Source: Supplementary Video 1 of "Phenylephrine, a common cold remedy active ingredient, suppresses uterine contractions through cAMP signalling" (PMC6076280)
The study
The authors test how phenylephrine, a cold-remedy ingredient and α1-adrenoceptor agonist, affects contractility of the mouse uterus, using tension recordings from uterine rings and strips, isolated muscle cells and whole tracts.

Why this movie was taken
It looks at spontaneous wavelike uterine movement (peristalsis) in intact organs. Two whole reproductive tracts from female C57BL/6 mice (2–4 months), each including oviducts, uterine horns, uterine body, cervix and vagina, lie in one Petri dish at room temperature. They are first in oxygenated Krebs solution, then moved by hand to another dish of Krebs with 1 µM phenylephrine, then returned to the Krebs dish, so positions change between segments. Ordinary colour camera video, with no fluorescent marker. A card beside the dish reads "Krebs" in the first and last frames; the organs are not labelled in those frames. Playback speed, segment durations and scale are not stated; many frames are repeats.

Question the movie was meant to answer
Does phenylephrine in the bath change the spontaneous movements of the uterine horns, and if so how?

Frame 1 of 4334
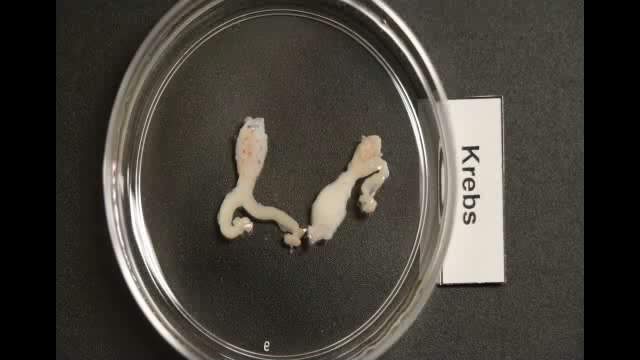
Each mouse tract is a continuous muscular tube, and the uterine horns are its contractile pumps. In the tract farther from the card, the broad vaginal and cervical end narrows into the uterine body, which forks into two horns, each tipped by a knotted oviduct. The other tract probably has its wide, pale vaginal end nearest its neighbour, with the horns folded at the opposite end; their overlap makes those parts harder to assign.

The horn wall has an inner circular muscle layer that narrows the lumen and an outer longitudinal layer that shortens and bends the horn. From other work, myometrial cells depolarize spontaneously, calcium enters through L-type channels, and gap junctions spread the excitation, so waves can travel without nerve input. Room temperature probably slows them.

Phenylephrine would classically act on α1-receptors through Gq, IP3 and calcium to strengthen contraction. However, adrenergic agonists can also relax the uterus through β2-receptors and cAMP, so the direction of the response is open.

At this baseline in Krebs, one horn of the clearer tract is hooked and the other gently bowed, with no sharp constriction ring. A single frame cannot separate muscle tone from how the organs were laid down, so spontaneous activity remains to be seen.

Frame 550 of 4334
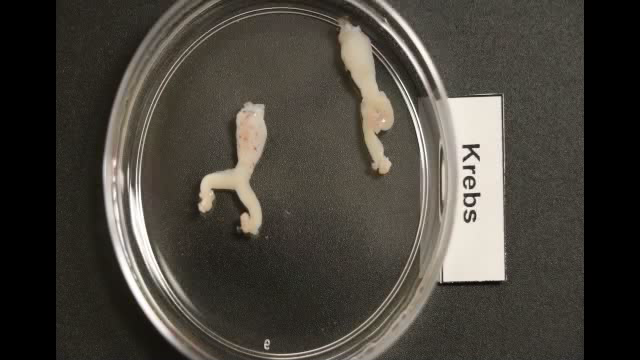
The uterine horns are spontaneously active in Krebs, before any agonist. In the clearer tract, the hooked horn unrolls, extends sideways, curls back under and reopens. Its partner swings up beside the vagina twice, dropping back after each swing, and by now both horns are bent with curled tips. The vagina hardly shifts during most of this, so the horns must be bending themselves rather than being carried along.

Bending this large fits longitudinal muscle shortening on one side of the tube and then relaxing, probably driven by myometrial pacemaking with calcium entry. During the partner's first upward swing the other horn straightens and lifts too, whereas during the second it changes little, then curls under just as its partner drops. The horns therefore sometimes move together and sometimes apart, as loosely coupled pacemakers could produce. No travelling constriction ring is clear, so circular-muscle peristalsis is not shown directly.

The other tract's horns unfold into a fork and refold, confirming that its vaginal end was nearest its neighbour. The whole organ also pivots in two abrupt turns and ends up at the dish wall, perhaps pushed by its horns, though fluid drift could contribute; no tool is in the dish.

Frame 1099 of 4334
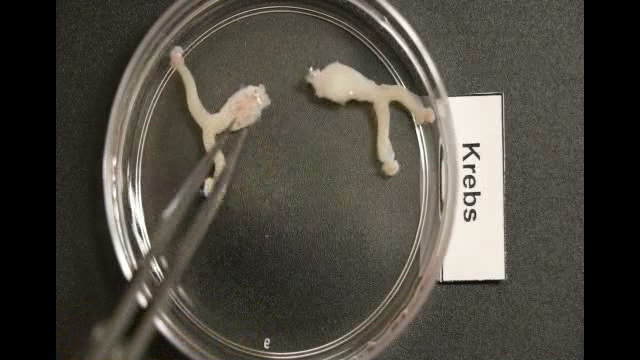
The horns are still spontaneously active in plain Krebs, and their timing strengthens the case for separate pacemakers. In the clearer tract, one horn uncurls, sweeps up toward the vagina and settles out sideways while its partner hardly changes. The partner then swings sideways and gradually drops back while the first stays extended. Its two opposing curves suggest that different segments shorten on different sides, as patchy longitudinal-muscle excitation would produce. A travelling constriction ring is still not evident.

The other tract's horns draw together, fork widely, refold and open again. As they reopen, the whole organ pivots, with one horn reaching the dish wall. The neighbouring vagina stays put, which argues against strong bulk flow, so the horn probably levers the organ around, though unseen handling remains possible.

Forceps now grip the clearer tract, so its final posture is passive. This repeated bending and relaxing is the baseline for judging phenylephrine.

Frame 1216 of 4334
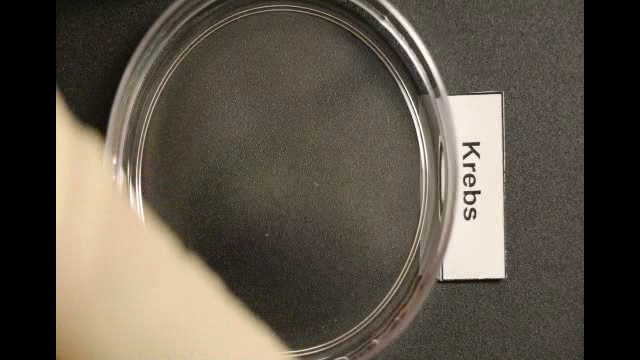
The baseline recording ends here because both reproductive tracts are lifted out of the Krebs dish, so these frames carry no information about spontaneous contraction. The clearer tract goes first. Its neighbour keeps essentially the same forked posture until the forceps reach in beside it; its vaginal end then swings toward the dish wall before the forceps grip it and lift it out. That swing is almost certainly a push from the forceps and should not be counted as horn bending.

The dish is now empty and still marked Krebs, so exposure to phenylephrine has not been shown yet. Out of view, the myometrium probably keeps its pacemaker activity, but the transfer could disturb it: in other smooth muscle, stretch can itself depolarize cells and trigger contraction. Phenylephrine must also diffuse through the outer layers of the wall to reach the deeper muscle. A change in the first moments after transfer could therefore reflect handling, whereas a sustained change that reverses on return to Krebs would point more strongly to the drug.

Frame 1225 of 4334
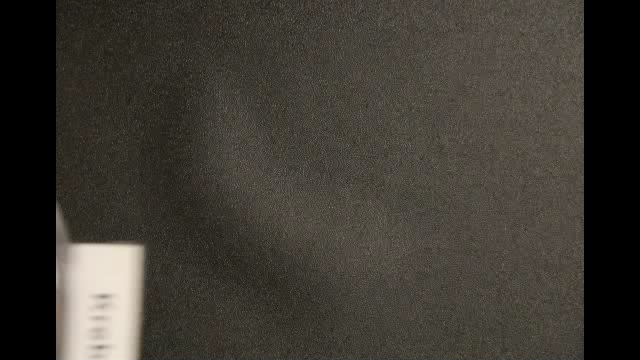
Neither reproductive tract is in view, so this interval says nothing about how the uterine horns are behaving or responding to phenylephrine. The empty Krebs dish and its card are being taken away, by the gloved hand that reached across it, while the cloth beneath stays still, so dishes rather than the camera are being moved. The tracts will therefore be shaken with any dish that is carried in.

The horns were last seen bending and relaxing in plain Krebs, and that remains the baseline. Their myometrium has probably kept its pacemaker activity, since a brief transfer should not abolish a rhythm generated within the muscle itself, but this cannot be checked here. When the organs reappear, their first posture will reflect how they were laid down. The useful evidence will be whether each horn goes on bending and relaxing, bends more often or more strongly, or holds still, and whether a stilled horn looks shortened and tense or slack.

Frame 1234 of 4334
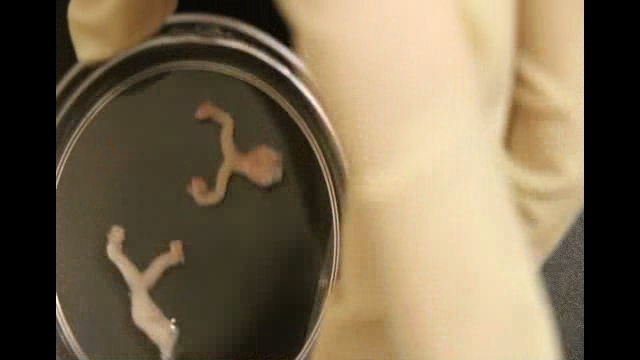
Both reproductive tracts are back in fluid, presumably the 1 µM phenylephrine bath given the stated order, although no label is visible yet. Their uterine horns can now be followed again. One tract holds its two horns in an open Y with bent tips. In the other, the horns spread from the uterine body and one hooks round at its oviduct end.

Neither posture reveals a drug response, because gloved hands are still at the dish and the horns may simply lie as they were placed. The curled ends could be residual longitudinal-muscle tone, but the horns bent this way in plain Krebs too. Neither horn pair changes shape noticeably in the short time both are visible, which is too brief to call them quiet given how slow the baseline movements may be.

If phenylephrine is present, it has probably begun diffusing through the outer wall toward the longitudinal muscle, and then the circular layer. These postures are the starting point for judging later bending.

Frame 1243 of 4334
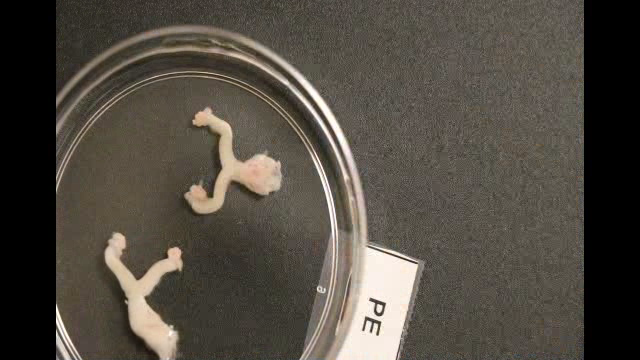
Both reproductive tracts are now confirmed to be in phenylephrine, since the card beside the dish reads "PE", but the uterine horns show no clear response yet. One tract keeps its open Y and the other keeps one horn bowed and one hooked, essentially as they were laid down. With the hands gone, further bending can be credited more safely to the muscle. The horns look smooth and even in width, with no constriction ring and no obvious shortening.

The interval is too short to separate a quiet phase from inhibition or from incomplete drug penetration. Phenylephrine may already be reaching α1-receptors on the outer longitudinal muscle, where Gq signalling would favour contraction, but nothing here shows that. The tissue's paler look follows the change in exposure as the hands leave, so it is not evidence of α1-driven vessel constriction.

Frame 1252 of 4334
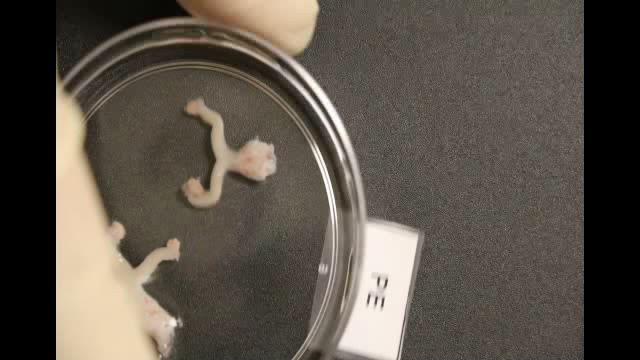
The uterine horns still show no active response to phenylephrine. In the tract that stays fully visible, one horn remains gently bowed and the other hooked at its oviduct end, with no new bend, shortening or constriction ring. The small shift in both tracts is passive, because the dish and its PE card move with them while gloved hands are back at the rim. My earlier remark that the hands were gone held only briefly.

In the neighbouring tract, the exposed horn keeps its curve, but a hand now hides much of the other, so that horn cannot be scored. Pinkness in the vaginal walls is visible again with the hands in view, supporting exposure rather than vessel constriction as the cause of the earlier pallor.

Holding shape could mean steady longitudinal-muscle tone, or slack horns resting where they were laid. Phenylephrine is probably still diffusing inward, so this stillness is not yet evidence of inhibition.

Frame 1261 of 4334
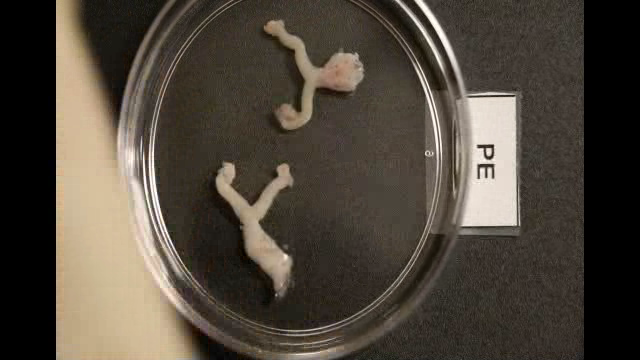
The uterine horns keep their posture in phenylephrine, with no detectable bending, shortening or constriction ring. Both tracts and the PE card turn together as gloved hands set the dish in place, so this is passive rotation of the dish rather than muscle pulling. Within each organ, the angles between the vagina, uterine body and horns are preserved.

The horn hidden by the hand is visible again and holds its arm of the open Y, curled at the oviduct end, so all four horns can now be scored. None shows the large swings seen in Krebs, but those swings had quiet spells between them, and this stretch is short with a hand still beside the dish.

The muscle is therefore neither clearly excited nor clearly silenced. If phenylephrine were driving a strong α1-mediated contraction, the horns should shorten or thicken; its absence so far is also compatible with incomplete diffusion into the wall. The test is whether these bends persist undisturbed.

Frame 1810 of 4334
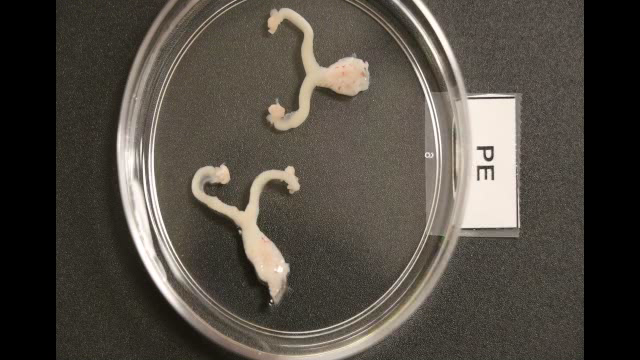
The uterine horns are losing tone in phenylephrine: three of the four lengthen and drift into open arcs instead of swinging back and forth as in Krebs. In the Y-shaped tract, the horn farther from the card extends into a wide hook and becomes more than half as long again, while its partner lengthens by about a third and arches outward. In the other tract, one horn loses its kinks, lengthens by about a third early on and then holds a smooth curve; its hooked partner gains only about 5%. The longest horns are now longer than any measured extended horn in Krebs. The vaginas barely shift, so this is not whole-organ drift.

Lengthening without re-shortening, with thinning of the Y-shaped tract's horns, fits relaxing longitudinal muscle and argues against sustained α1-driven contraction. The changes are fastest at first and then slow, as they would if drug were entering the wall. A rise in cAMP, perhaps through β-receptors, could lower calcium and myosin phosphorylation, but recovery from handling could also contribute. Small notches along the longest horn may be residual local contraction or wall folds, so activity may not be fully abolished. Washout will test reversibility.

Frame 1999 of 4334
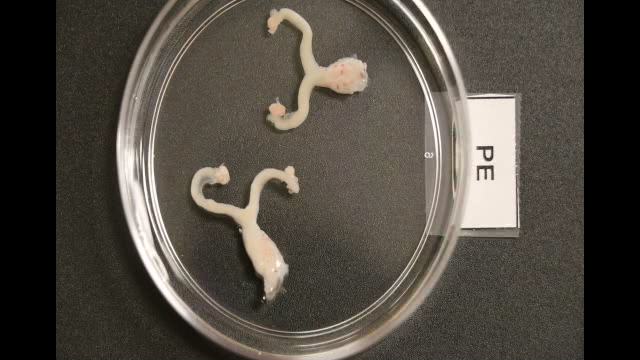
The uterine horns are now nearly still in phenylephrine, and they remain long and slender, which fits relaxed muscle better than a sustained contraction. In the Y-shaped tract, the uneven base of the longest horn gradually smooths and straightens, dropping into a flatter line from the uterine body while its tip stays hooked. This supports my guess that the unevenness was residual local contraction, now fading, although passive settling of a slack wall could look similar. Its partner and both horns of the other tract barely change. The Y-shaped tract's vagina shifts slightly, too little to drag the horns.

No horn makes the bend-and-return swings seen in Krebs, so coordinated pacemaker-driven excitation is probably suppressed or too weak to bend the organ. Raised cAMP through β-receptors could do this, but the frames cannot identify the receptor. Declining tissue condition is another possibility, so recovery after washout remains the key control.

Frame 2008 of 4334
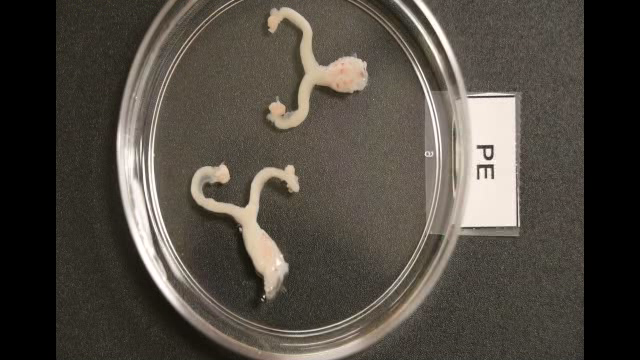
The uterine horns do not visibly change in phenylephrine over this short interval. All four keep their length, width and curvature, and the two tracts shift together by a barely detectable amount, so that shift is passive rather than muscle pulling.

The longest horn still has a slight shoulder where its straight base meets the hooked part, so its smoothing is not complete. The shoulder neither deepens nor travels, unlike a peristaltic constriction. It could be a little remaining local tone or simply a fold in a slack wall.

The stillness is consistent with myometrium that is relaxed and not firing coordinated bursts, but the interval is too short to add much weight. The stronger evidence remains the earlier lengthening and the loss of bend-and-return swings. Only renewed bending in fresh Krebs would separate reversible inhibition from failing tissue.

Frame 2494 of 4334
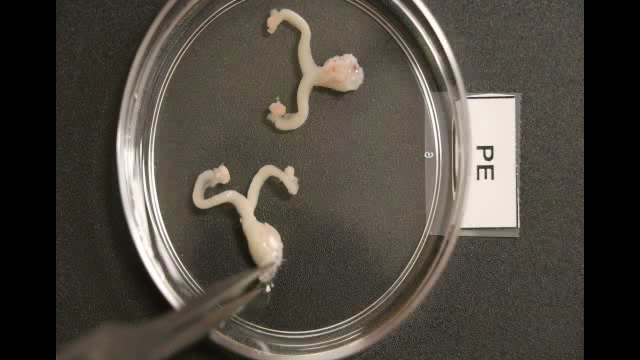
The uterine horns stay quiescent through the rest of the phenylephrine exposure, with none of the four making a bend-and-return swing or constriction until forceps grip the Y-shaped tract's vagina. This longer quiet stretch strengthens the case that phenylephrine suppresses coordinated myometrial activity, though washout is still needed to exclude declining tissue.

The vagina of the Y-shaped tract is not equally still: it gradually shortens by roughly a tenth and bulges wider on one side while its horns hold position. Slow contraction of vaginal smooth muscle could do this. Noradrenaline contracts rat vaginal strips (PMC9098587), and the mouse vagina is normally quiet but can be driven to contract (PMC4206458), so the two regions may respond differently. Passive rolling or settling could look similar. The neighbouring vagina changes much less.

In the last frames, the base of the longest horn arches because the forceps push the vagina toward it, so this is not renewed peristalsis. Its tip hardly moves as the base buckles, which fits a slack, pliable horn but does not measure tone.

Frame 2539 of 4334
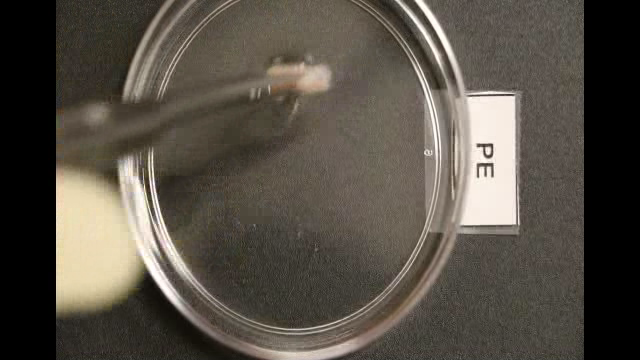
The phenylephrine exposure ends here as both reproductive tracts are lifted from the PE dish, so nearly all the tissue movement is passive. As the forceps raise the Y-shaped tract by its vagina, its horn bases bend further and its tips stay hooked, again consistent with pliable walls. The neighbouring tract keeps both horns in the same curves until it is gripped in turn. Its horns do not visibly contract when the bath is disturbed, but a tract also held its posture during the transfer out of Krebs, so this adds little evidence for inhibition.

The washout will now test reversibility. Recovery should probably lag, because phenylephrine must diffuse out of the wall and its intracellular signal must decay; if that signal is cAMP, phosphodiesterases would break it down before pacemaker-driven calcium entry could again recruit coordinated contraction. An immediate movement could be a response to handling, whereas repeated bending and relaxing would argue against failing tissue.

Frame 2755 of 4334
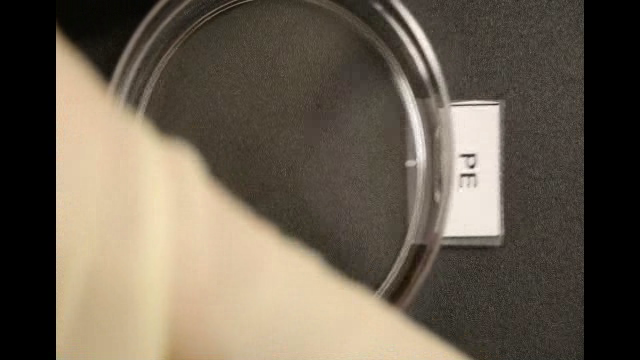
Both reproductive tracts have left the phenylephrine dish, so the uterine horns cannot be scored here. The last organ is carried out at the start, the PE dish then stays empty, and finally a gloved hand reaches across and begins to move it away.

The gap still matters for reading the washout. The tracts are presumably already in the Krebs dish while the camera stays on the empty one. If so, phenylephrine is beginning to diffuse out of the wall and the muscle may start regaining excitability unseen. Repeated or held frames could make this gap look longer or shorter than it was, so the delay before recovery cannot be timed from the first view in Krebs. If the horns are already bending when they reappear, that would not prove instant reversal; if they are still slack, drug retained in the wall would be one explanation and failing tissue another. The reversibility test is still open.

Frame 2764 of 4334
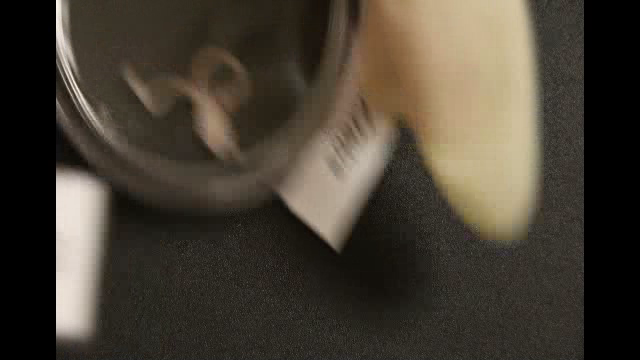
A reproductive tract is back in fluid, presumably at the start of washout in Krebs, although the writing on the card is smeared because a gloved hand is carrying the dish into place; a second card is still at the edge of the view. Its uterine horns spread from the uterine body in contrasting shapes: one curves round into a hook or loop, and the other has a sharp kink partway along. The horns could be regaining longitudinal tone, but a slack horn released from forceps would fold just as easily, and blur prevents a judgement of how tight the curve is, of horn width or of any local constriction.

No bending movement can be credited to the muscle yet, because the fluid and tissue are being swung along with the dish. The second tract is not visible. As phenylephrine leaves the wall, pacemaker-driven calcium entry may recover; unfolding and refolding with the dish undisturbed would show it.

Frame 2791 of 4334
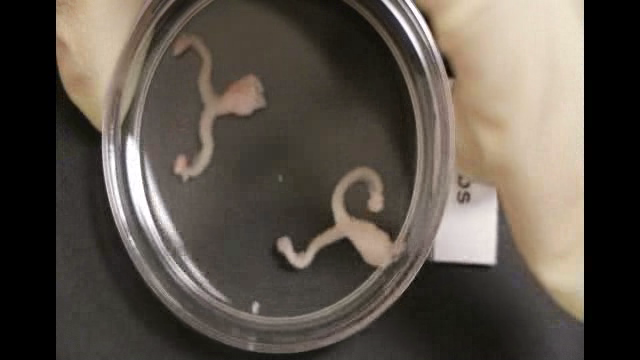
Both reproductive tracts are now in the washout bath, and the uterine horns have not visibly resumed their own movement. The exposed end of the card's writing fits "Krebs" rather than "PE". One tract spreads its horns to either side of a short, pink vagina, with both oviduct ends curled. In the tract nearer the card, one horn forms an open hook and its partner a sharp bend near the oviduct. These shapes persist while gloved hands set the dish in place, so the changes of position are passive.

An open hook and a single sharp bend need no returning tone, because slack horns laid down by forceps could rest this way. The horns look fairly even in width, with no constriction ring. Phenylephrine has probably only begun to leave the wall, and relaxation signalling may outlast it. Stillness this early therefore neither supports nor rules out reversibility; these postures are the starting point for judging recovery.

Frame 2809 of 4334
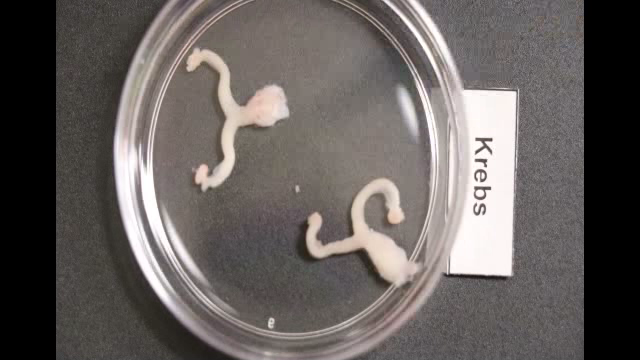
One uterine horn may be making its first movement of the washout, in a bath now confirmed as Krebs by the card. In the tract nearer the card, the sharply bent horn lifts and its oviduct end swings upright, opening the tight angle into a rounder hook. Its partner keeps its arc and the other tract's horns hardly change, so dish or camera motion alone cannot explain it, although the vagina of the same tract also turns slightly.

Longitudinal muscle regaining excitability on one side of the horn could do this, as phenylephrine leaves the wall and calcium entry recovers. However, the swing occurs while gloved hands are still at the dish, and the horn then holds its new shape once they withdraw. A slack horn unfolding after placement, or nudged by fluid, remains plausible.

No constriction ring or return swing follows, so this is a candidate for recovery rather than proof. Repeated bending in the undisturbed dish would decide it.

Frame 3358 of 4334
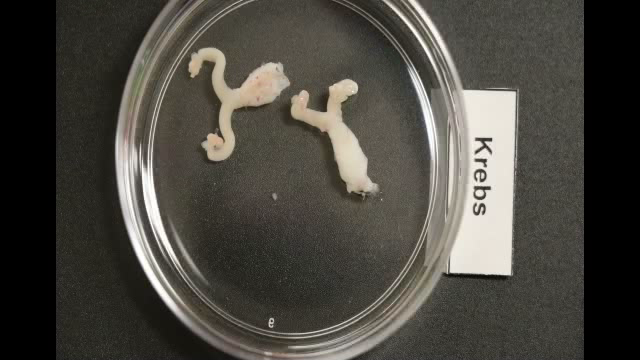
The uterine horns have regained spontaneous contraction in Krebs, so the quiescence in phenylephrine was reversible and not simply failing tissue. The first clear sign comes with no hand or tool in view: in the tract nearer the card, the bent horn curls on into a closed loop while its partner holds its hook. Forceps then drag this tract away from the wall and grip its neighbour's vagina, so those jumps are handling. After the forceps leave, the active tract's horns fold together, then one extends while its partner balls up at the uterine body. The balled horn reopens into a hook and kinks again, and the extended one curls over. Both end short and stout, as longitudinal shortening would produce, though lifting off the dish floor could exaggerate it.

The other tract recovers more modestly: one horn coils tightly and reopens, and later its partner bends into a hook. Separate pacemakers and unequal drug clearance could explain the uneven timing, and stretch from the forceps may have helped excite the muscle.

As the drug leaves, falling inhibitory signalling, possibly cAMP, would let calcium entry drive contraction again. Narrow necks beside the folds may be constrictions or kinks; no travelling ring is clear.

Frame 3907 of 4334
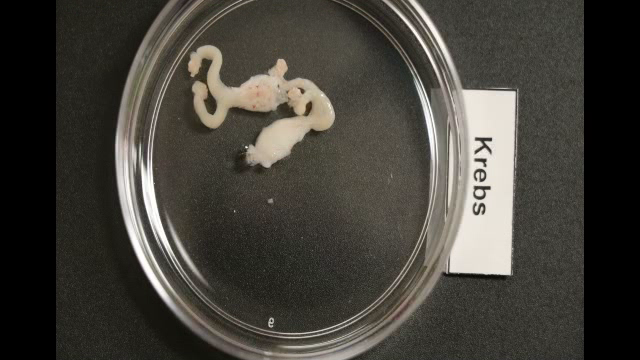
Recovery is now sustained in both tracts: the uterine horns bend and relax repeatedly in Krebs, which strengthens the case that phenylephrine reversibly inhibited them. In the active tract, both horns curl inward until their oviduct ends meet. One then extends while its partner balls up, and later the pair arches together, spreads and refolds. The horns therefore sometimes move together and sometimes independently, as loosely coupled or separate pacemakers could produce.

The neighbouring tract's lower horn coils into a compact ball and reopens into a hook, while its partner keeps its S-shape. That coiling begins before the tracts touch, so it is probably the horn's own longitudinal-muscle contraction, driven by renewed calcium entry.

The active organ also shifts and turns around, probably levered by its horns, though buoyancy may help. Its later contact with the neighbour makes small displacements there ambiguous. The movements look at least as large as at baseline, but rebound excitation cannot be separated from normal recovery. The narrow neck near the cervix may be anatomical; no travelling constriction is clear.

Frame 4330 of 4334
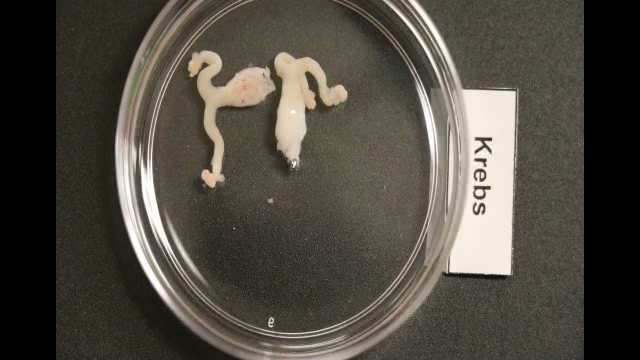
Both tracts are still contracting spontaneously as the recording ends, so recovery in Krebs has lasted through many cycles of bending and relaxing. In the active tract, both horns shorten into stout stubs, lengthen into an open Y, bunch beside the vagina, then partly reopen. Their alternating shortening and lengthening fits longitudinal muscle contracting and relaxing as calcium entry rises and falls.

The neighbouring tract's lower horn uncurls, bends into an S, then swings away and briefly becomes shorter and straighter before lengthening again. Its uterine body barely moves, so the horn is probably acting itself; shortening without a curl suggests muscle around its circumference contracted together, though tilting could contribute. Its end near the oviduct later looks narrow, possibly from circular contraction, but no constriction visibly travels. Its partner mostly keeps its S-shape.

Together, active, quiet and active again supports reversible inhibition of horn movement by phenylephrine. β2-receptors and cAMP could explain it, but that needs antagonists, and a vehicle transfer would exclude handling.

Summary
Each mouse uterine horn is a muscular tube. Known physiology: spontaneous depolarization opens L-type calcium channels, and gap junctions spread excitation through the myometrium; longitudinal muscle shortens and bends the horn, while circular muscle narrows it. In Krebs (frames 1 to about 1049, when forceps enter), the horns repeatedly bent, extended and refolded, sometimes independently and sometimes together. Handling made the transfer unscorable until both tracts reappeared at 1234, with the bath labelled PE by 1243. In phenylephrine, horns first kept their posture; by 1810 three of the four had lengthened, one by more than half and two by about a third, and bend-and-return swings had stopped. By 1999 they were long, slender and nearly still, and remained so until forceps arrived just before 2494. Both tracts were lifted out around 2539. Back in Krebs, one horn made an ambiguous swing by 2809 and curled into a closed loop by 2825, before forceps repositioned the tracts (about 2833–2857). Clear bending, shortening and re-extension followed and continued to 4330, more strongly in one tract. The muscle therefore probably relaxed and stopped coordinated contraction reversibly, although neither calcium nor electrical activity was measured.

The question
Yes: phenylephrine was associated with near-cessation of spontaneous horn movement and with lengthening consistent with relaxation, and movement returned on washout. Over 40 frames, the outline of the organs changed by about 37% on average at baseline (1–1000), 5–6% in phenylephrine (1500–2370) and 38–39% after return to Krebs (2900–4290). Visually the answer is clear: active, quiet, active again in both tracts, which argues against failing tissue. Causally it is partial. Only two tracts are shown, there is no vehicle transfer, forceps and dish movements disturb the start of each bath, and held frames and unknown playback speed prevent rates or delays being measured. No travelling constriction was resolved, so peristalsis itself was not scored. The movie cannot identify the receptor; β2-receptors and cAMP are one possibility, and the β2-agonist salbutamol is used to stop contractions of isolated mouse uterine horns (PMC11180618).

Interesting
1. Horns of one tract often moved separately but sometimes together (baseline; 2825–4330). They may have separate, weakly coupled pacemakers. Moderately sure of the partial independence, unsure of the cause. Paired electrical or calcium recordings, before and after cutting the uterine body, would test this.

2. The vagina of one tract gradually shortened by about a tenth and bulged wider between 2008 and 2494 while its horns stayed still. Phenylephrine may contract vaginal muscle while relaxing the uterus, through a different receptor balance; noradrenaline contracts rat vaginal strips (PMC9098587). Low confidence, because rolling or settling could look similar and the neighbour changed much less. Tension recordings from vaginal and horn strips with α1- and β2-antagonists would distinguish these.

3. Recovery was uneven: one tract moved vigorously by 3358, the other more modestly, and later movements looked at least baseline-sized. Estrous stage (in one study mouse horns contracted most in diestrus, PMC11180618), drug clearance, forceps stretch or rebound excitability could contribute. Fairly sure of the unevenness, unsure of any rebound. Staging the mice, timed vehicle and drug washouts, and blinded tracking of horn length and curvature would help.

